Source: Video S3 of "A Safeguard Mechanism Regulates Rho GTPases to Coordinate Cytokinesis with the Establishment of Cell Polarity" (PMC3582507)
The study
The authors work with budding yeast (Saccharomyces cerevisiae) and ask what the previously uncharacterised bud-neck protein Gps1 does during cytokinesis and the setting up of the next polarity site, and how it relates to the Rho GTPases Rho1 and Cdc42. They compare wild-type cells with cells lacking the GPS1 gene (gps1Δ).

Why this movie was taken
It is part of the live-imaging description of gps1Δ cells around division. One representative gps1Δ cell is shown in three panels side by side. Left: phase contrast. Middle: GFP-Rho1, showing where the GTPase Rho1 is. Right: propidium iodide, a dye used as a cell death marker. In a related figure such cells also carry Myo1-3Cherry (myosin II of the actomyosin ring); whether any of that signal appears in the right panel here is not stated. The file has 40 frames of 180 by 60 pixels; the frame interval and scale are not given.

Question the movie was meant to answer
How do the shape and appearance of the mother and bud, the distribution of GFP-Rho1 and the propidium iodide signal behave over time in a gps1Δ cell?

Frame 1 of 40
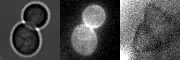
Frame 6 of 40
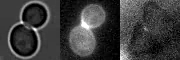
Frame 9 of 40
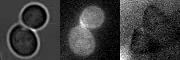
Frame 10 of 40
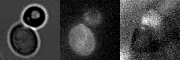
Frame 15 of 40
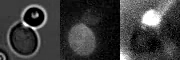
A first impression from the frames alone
Two neck structures part company at lysis: the Rho1 streak goes with the bud, the right-panel spot stays with the mother. Seen: by frame 9 the remaining GFP-Rho1 streak lies mainly along the bud's side of the neck, and at frame 10 it disappears with the bud's contents. The compact right-panel spot at the same edge is still there in frame 10 and is found again at that place later, beside the living mother. Inference: the pre-lysis spot probably belongs to the mother's cortex and the last Rho1 to the bud's. The mother could then have begun a new site facing the bud's unfinished wall, and the bud could have been killed from outside by its mother's polarity site instead of by its own. This goes beyond 'repolarisation before lysis' because it asks which compartment is responsible. The spot's identity (Myo1-3Cherry or other) is not stated, and optical resolution cannot separate two membranes across a septum.

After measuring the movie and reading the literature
Mother's bud-site spot outlasts daughter's bursting
In one filmed yeast cell of a mutant that separates badly, a small red spot at the division site outlasts the bursting of the daughter and the living mother buds there, while the green Rho1 signal beside it disappears in the frame of the burst.

What cannot be decided comes first. This movie has one cell and one lysis, no label for either compartment, and a septum too thin for the optics. Which side's membrane held the last Rho1, and what killed the bud, are not tested by it.

What is seen is solid. A gps1-delta mother and bud have divided, GFP-Rho1 gathers at one edge of the neck, and the bud bursts between frames 9 and 10. A compact red spot at that edge stands above the noise before the burst and remains at the site to frame 40, sinking to noise level only in frame 13 under glare. The Rho1 streak, already fading since frame 6, is gone at frame 10, and the mother's corner keeps no excess although the same measure finds one there later. From about frame 14 a GFP-positive bulge grows beside the dead bud, with no such rise in a mirror region: the mother buds at the spot.

Ownership is less secure before the burst. The spot lies inside the mother's outline at every threshold tried, by 1.4-5 px after channel correction, but the septum edge seems to shift 1-2 px toward the bud at lysis, which shrinks that margin, most for frames 5-7. The Rho1 side could not be assigned: at frame 9 the split runs from 8.1/2.0 in the mother's favour to 3.4/6.7 in the bud's, depending on the outline.

The spot is probably Myo1-3Cherry. Fig S11 shows that strain with propidium iodide in the same red column, and in Video S5 Myo1 also outlasts the daughter's death, making 2 of 2 filmed lyses. A ring remnant in the earliest frames remains possible.

Much of this is already in print. Fig S1B shows, in normal cells, Rho1 on the daughter's side and a Myo1 ring on the mother; wild-type Video S1 shows the two 7.8-9.4 px apart. Against a general rule, in the gps1-delta cell of Video S2 they coincide (0-2.2 px). Figs 4A and S12 show Myo1, and in S12 Cdc24, staying after daughter death. What is left is one event in which the Rho1 streak vanishes with the bud and the spot does not.

The idea that the mother's site killed the bud from outside fits the order of events, since the spot precedes lysis by four or five frames. But visible bud growth follows lysis, and a thin wall failing by itself fits equally well. Compartment-specific labels over many lyses are needed.

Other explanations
1. Pre-lysis spot is the remnant of the contracting ring. For: weak mid-neck red line in frames 4-5 while Rho1 is recruited; spot slides along the septum in frames 5-9. Against: ring gone by frame 5 in S2 and by frame 9 in S4, whereas this signal never vanishes before the new bud. About 0.2, frames 5-7 mainly.
2. PI on septum or scar, or glare. For: shared channel; brightening late. Against: spot strongest before lysis is in frames 6-8, before PI entry. 0.08 before lysis, 0.2 for late brightening.
3. Misregistration makes the spot-streak separation. Raw separation 4-5 px, offset about 1 px; S2 peaks agree within 2.2 px. 0.1.
4. Rho1 was in both cells, and the mother's share decayed or was released at lysis. For: excess nearly halves from frame 8 to 9; split is threshold-dependent; in S2 late Rho1 lies with Myo1 on the mother. Against: lost signal peaks on the bud side; mother corner drops to zero excess. 0.5, not excluded.
5. Thin daughter wall fails by itself; the mother's site is a bystander. For: visible bud growth only after lysis. Against: the paper argues >95% have septum defects but 30-40% of daughters lyse. 0.45.
6. A polarity site on the daughter's own side kills it, as could be read from the symmetric active-Cdc42 signal (Fig 4C). Not testable here. 0.25.

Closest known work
Nearest, opened: PMC3582507 (the source). Same: rebudding at the old neck, Myo1/Cdc42/Cdc24 persisting past daughter death, Rho1 on the daughter with Myo1 on the mother in normal cells (Fig S1B). Different: does not follow Rho1 and the red spot through the lysis frame. Opened in part: PMC7328677 (review), Rga1 and Gps1-Nba1-Nis1 block repolarisation at current and old division sites; no lysis or compartment test in the passages read. PMC4951512 (review), passages returned were not informative on this. Seen only as search openings: PMC4038553, PMC3730058. Left as new: one lysis event in which the Rho1 streak disappears while the spot stays.

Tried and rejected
Registering the red panel on the dark cell silhouette: best fit at the edge of the search range, not used. First spot tracker jumped to the PI edge in frames 11-18; replaced. z-values in a check are meaningless (zero-noise background). The S5 mother mask merged with a neighbour, so only spot persistence is taken from S5. Rho1 purely on the bud at frame 9: rejected, split flips with threshold. My earlier reading that the Rho1/Myo1 split is the normal state for both genotypes: narrowed to wild type, because gps1-delta S2 does not show it. My earlier 'about 4 px inside the mother' narrowed after the septum-shift test.

